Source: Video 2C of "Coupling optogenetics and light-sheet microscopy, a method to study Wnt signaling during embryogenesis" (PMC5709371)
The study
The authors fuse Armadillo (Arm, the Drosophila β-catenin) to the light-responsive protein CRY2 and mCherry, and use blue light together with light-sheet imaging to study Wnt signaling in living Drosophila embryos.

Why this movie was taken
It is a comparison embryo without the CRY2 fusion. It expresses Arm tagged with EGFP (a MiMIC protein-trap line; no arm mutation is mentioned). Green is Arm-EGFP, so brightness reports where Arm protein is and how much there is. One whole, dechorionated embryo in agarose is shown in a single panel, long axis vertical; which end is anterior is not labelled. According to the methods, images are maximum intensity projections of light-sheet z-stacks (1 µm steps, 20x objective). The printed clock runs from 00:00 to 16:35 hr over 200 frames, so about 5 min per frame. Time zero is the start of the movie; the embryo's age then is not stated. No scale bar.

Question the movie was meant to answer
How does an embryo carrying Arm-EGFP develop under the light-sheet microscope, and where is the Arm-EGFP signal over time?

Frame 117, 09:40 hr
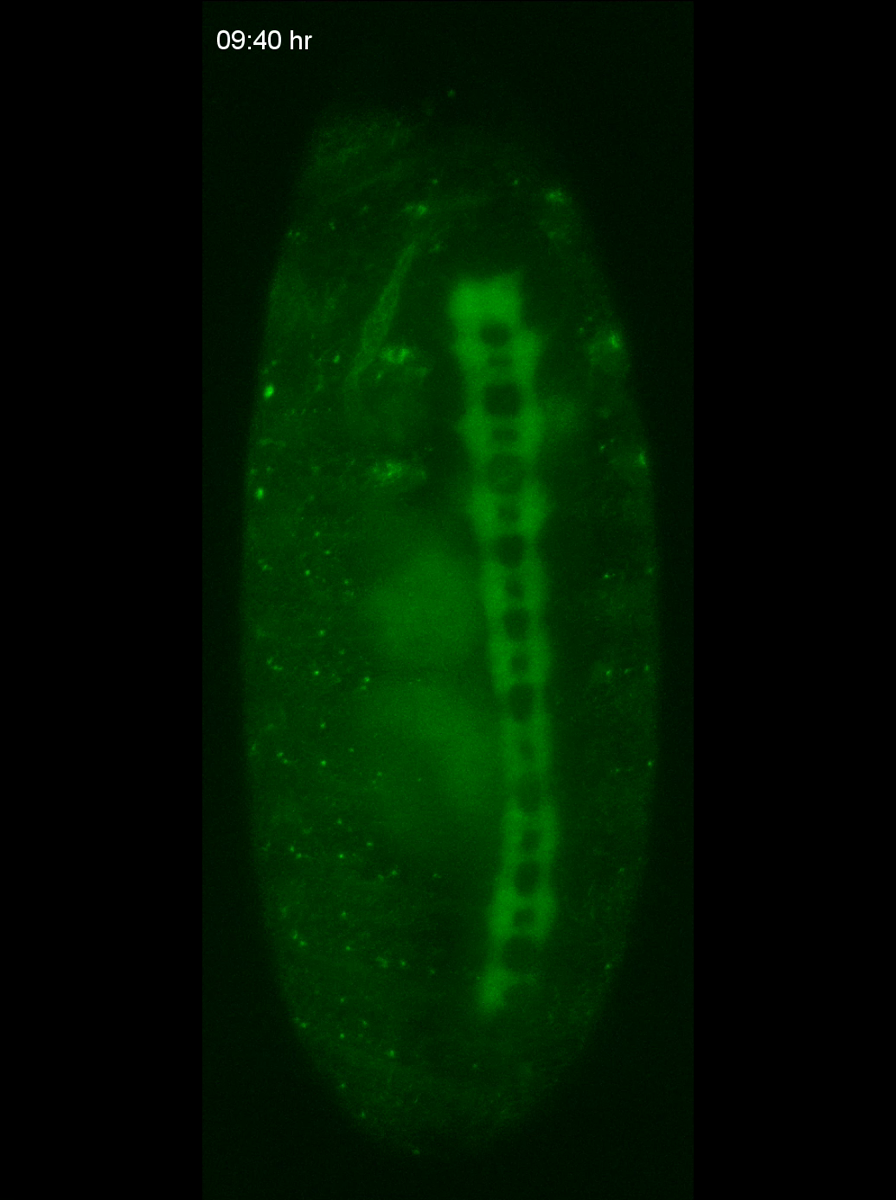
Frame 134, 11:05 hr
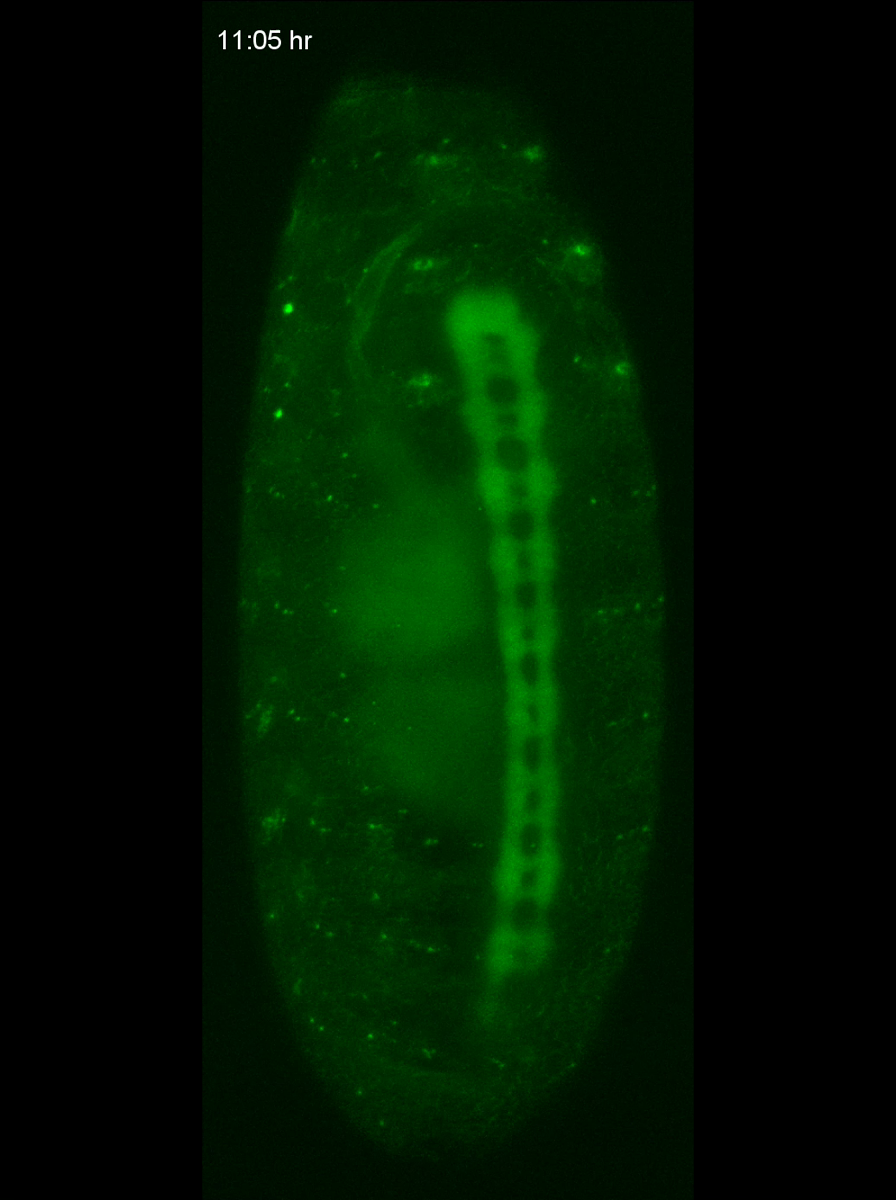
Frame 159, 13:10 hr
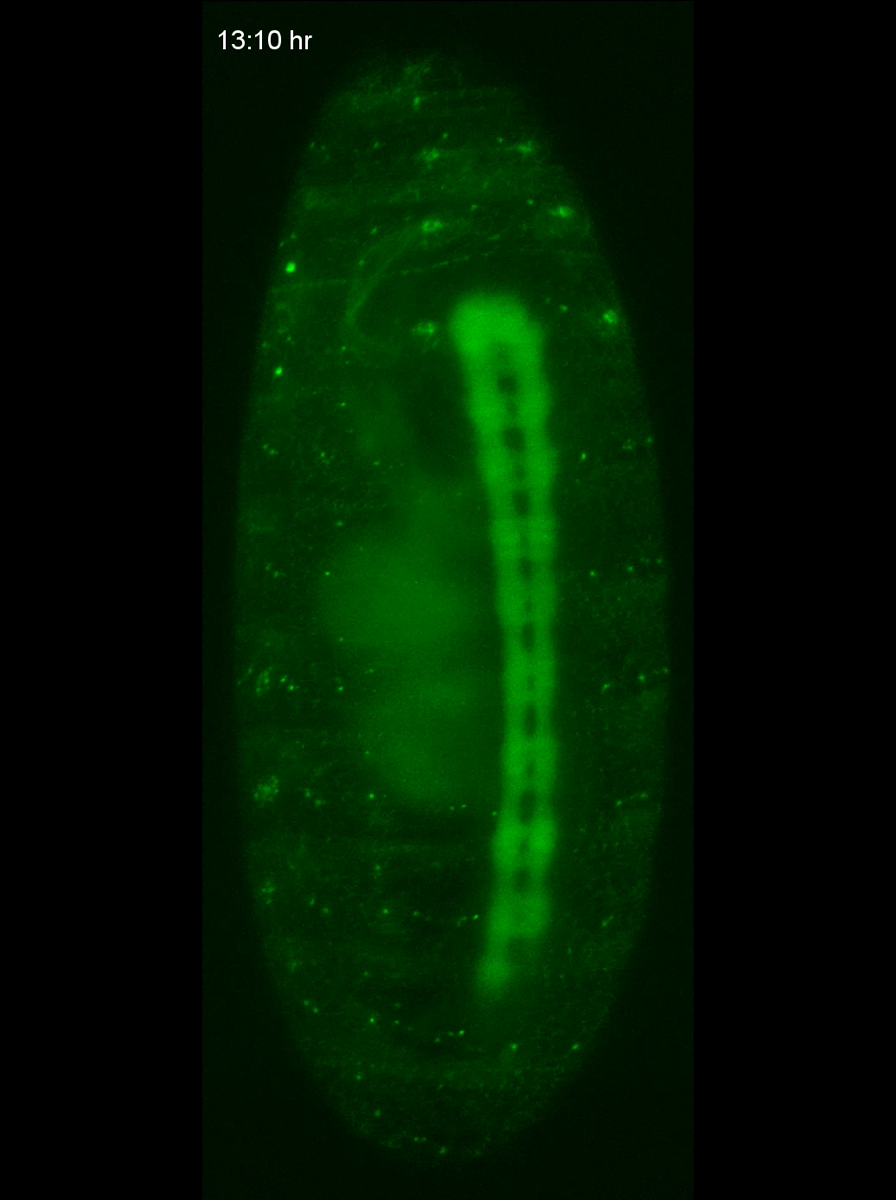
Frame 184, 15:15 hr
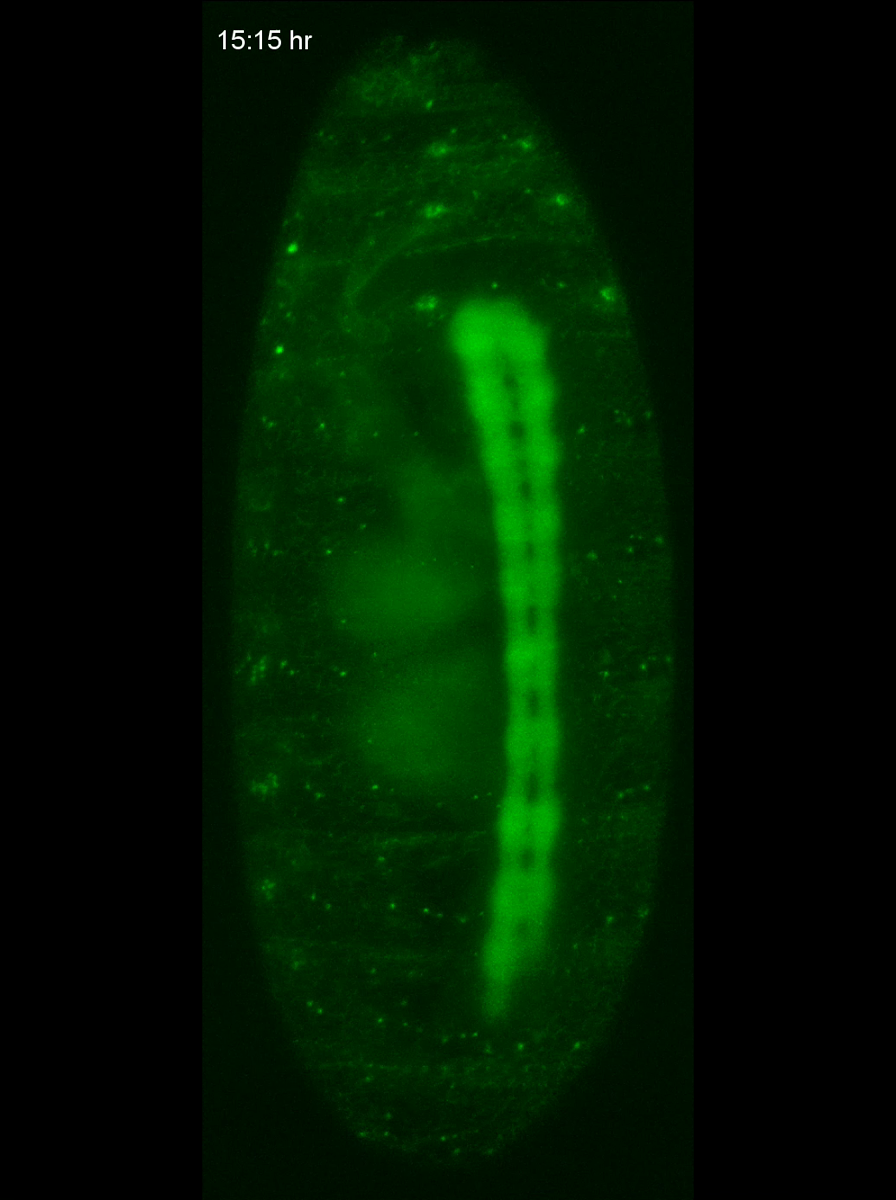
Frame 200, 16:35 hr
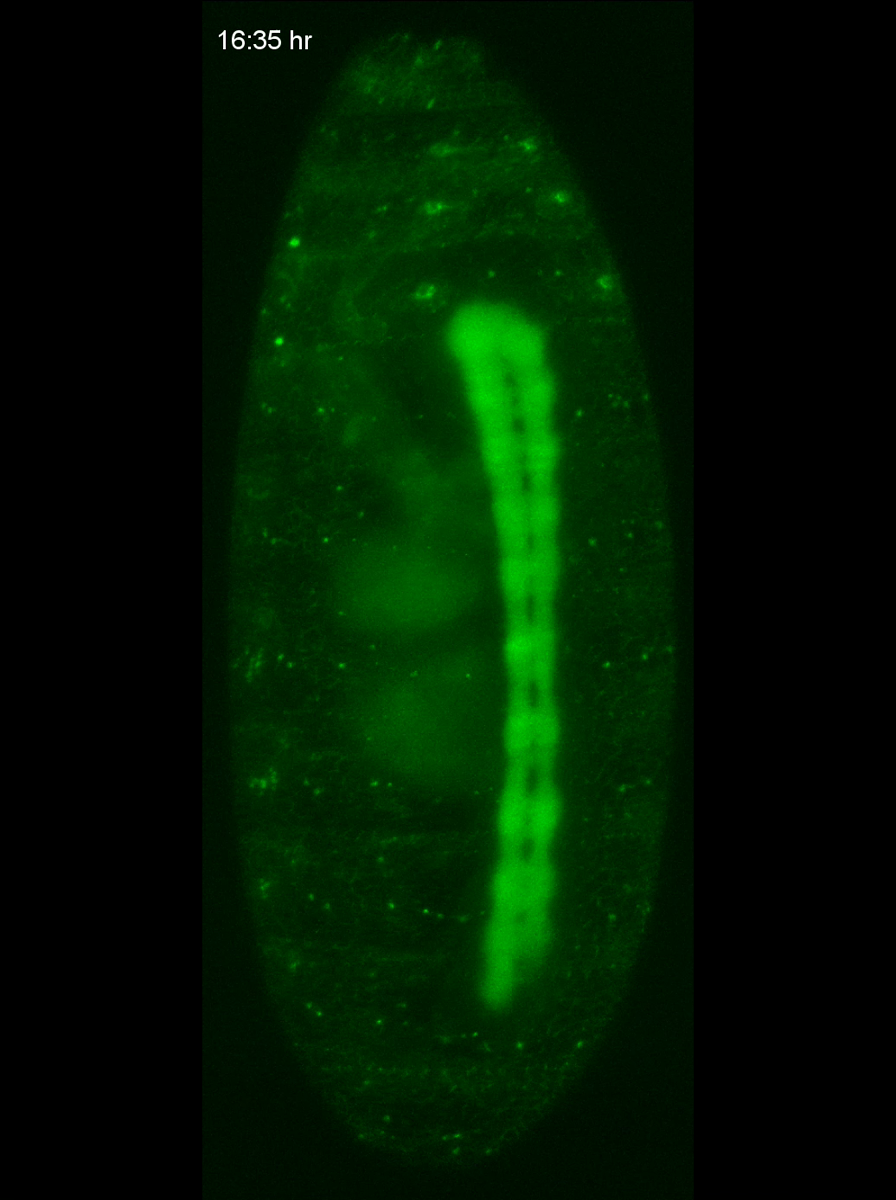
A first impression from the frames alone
Axon tracts keep gaining Arm-EGFP after cord shortening has nearly stopped. Seen: from about 12:15 to 16:35 the cord shortens by only a few percent, yet its signal keeps rising steadily in the close-ups while nearby epidermal puncta do not brighten comparably. The earlier notes offered tighter packing as one cause of brightening, but here packing along the cord's length is largely done. Established: other work describes a neural Armadillo splice form that lacks much of the C-terminal signaling region and accumulates as axons form, and Arm binds N-cadherin in axons. Inference: the late rise may partly report new accumulation of an adhesive, signaling-poor Arm form. Packing in depth, fluorophore maturation or a clearer light path could contribute.

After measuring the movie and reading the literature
Nerve cord keeps brightening as its shortening slows
In one fly embryo the Armadillo-GFP signal in the nerve cord rose by roughly 45% over the last four hours in all eight segments measured, including two that did not shorten, but the movie cannot tell new protein from thicker tissue or a clearer view, and does not test a special neural form of the protein.

The late embryo's nerve cord shortens while its core, the neuropil, fills with axons and synapses. Armadillo, the fly beta-catenin, binds cadherins at cell contacts and so can outline such tissue (established knowledge). Does the cord's late brightening exceed packing? Three deciding tests cannot be run: 3D totals, a neutral neuronal marker, and isoform coverage of the tagged line. This is one embryo in one projected channel.

What is seen. Background is flat, with no splicing and almost no saturation. From 12:15 to 16:35 the straightened cord's signal above its flanks rises 1.56 to 1.66-fold, on a slope of about 10-11% per hour that was already running before 12:15. All 8 of 8 tracked neuromeres rise. In the half of the cord away from the gut the gains are 1.38 to 1.62, median 1.45; above plain agarose the median is only 1.26. Larger values from a two-flank background, up to 2.02, were inflated by the dimming gut and I withdraw them.

What needs correcting. Shortening had not nearly stopped everywhere: the rear half shortens 2%, but the front half, which the first reader stressed, shortens 14%, and its first two neuromeres 24% and 18%. The test that survives is narrow: 2 of 8 neuromeres kept their length and both gain 1.45 to 1.48-fold. In-plane packing alone should not do this.

What goes against new protein. Peak brightness gain is larger where shortening is larger (r about -0.7, n=8). Epidermal puncta also brighten, by a median 7-28%, and puncta over the cord by 15-38%, with intervals overlapping the cord's gain. Clarity or focus may therefore explain a good share, although gut and body wall dim and the cord edge does not sharpen. Deep planes were removed before projection, so depth packing is open.

The neural isoform is untested. MiMIC lines differ in isoforms tagged and the paper does not say which this one tags. In Video 3A a full-length Armadillo fusion also reveals the cord ladder late, so the short form is not needed to label tracts; that embryo is mutant, partly lit, and not a replicate.

The paper calls these embryos normal; Figs 2 and 3 show no Arm-EGFP. The nearest opened work reports arm promoter activity rising through stages 15-17. Ordinary neuropil maturation with its Armadillo is the best reading, about 50% as the largest part.

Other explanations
1. Clearer light path, or cord closer to surface or focus: about 25% as the largest part. For: puncta brighten and more are detected (75 to 114 left, 60 to 100 right). Against: gut and wall dim, cord edge does not sharpen (0.0505 to 0.0461), but a gut sinking deeper could dim too.
2. Packing, including in depth: about 20%. For: front neuromeres shorten up to 24%, width -5%, peak gain follows shortening. Against: in-plane packing should conserve integrated signal, yet 8 of 8 rise; 2 of 2 unshortened neuromeres rise. Packing in depth is untestable here.
3. Neural, C-terminally shortened Arm isoform as main cause: about 5%, a subset of 'more protein' and untested. For: the first reader's recalled papers, not available to me. Weakly against its necessity: in Video 3A a full-length Arm cDNA fusion driven by arm-GAL4 also outlines the cord ladder; this is one mutant, partly illuminated embryo and does not exclude the isoform in Video 2C.
4. Display scaling, bleaching, saturation, splicing: not supported by checks.
5. Autofluorescence or EGFP maturation: untested; thought minor (inference).

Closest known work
Nearest opened: PMC4149885 (passages), arm promoter luciferase in live embryos. Same: arm output rises from stage 15 to 17, maximal before hatching. Differs: promoter, low resolution, passages do not place the rise in cord tracts. Left as new: a per-neuromere protein-tag brightness curve in one embryo, set against local shortening.
PMC9905486 (opened, passages): cord condenses while arbors grow more complex; no Arm reporter in passages read.
PMC4379497 (opened, passages): MiMIC lines tag all or only some isoforms; arm line not settled.
PMC2657781 (opened, passages): Arm cleavage; no neural isoform found by keyword.
PMC4148333 (search hit only): neurite ultrastructure in cord neuropil.
Papers on neural Arm isoform and DN-cadherin were not found, so their content is memory only; they may already report Arm in axon tracts.

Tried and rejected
First centreline (x1.80): it merged with the gut before about frame 150. Fixed-threshold masks: gut included. Two-flank per-neuromere values up to x2.02: replaced by the gut-free right half, which brings them to x1.38-1.62. Puncta peak height and counts: replaced by tracked flux, both directions reported because each selects survivors differently. Tip-to-tip length: replaced by midline gaps; gap jitter tested. Drift: median shift 0.4-1.1 px per frame after frame 151, too small to matter. Video 3A ratio: not used as a number, because gut crosses the boxes.

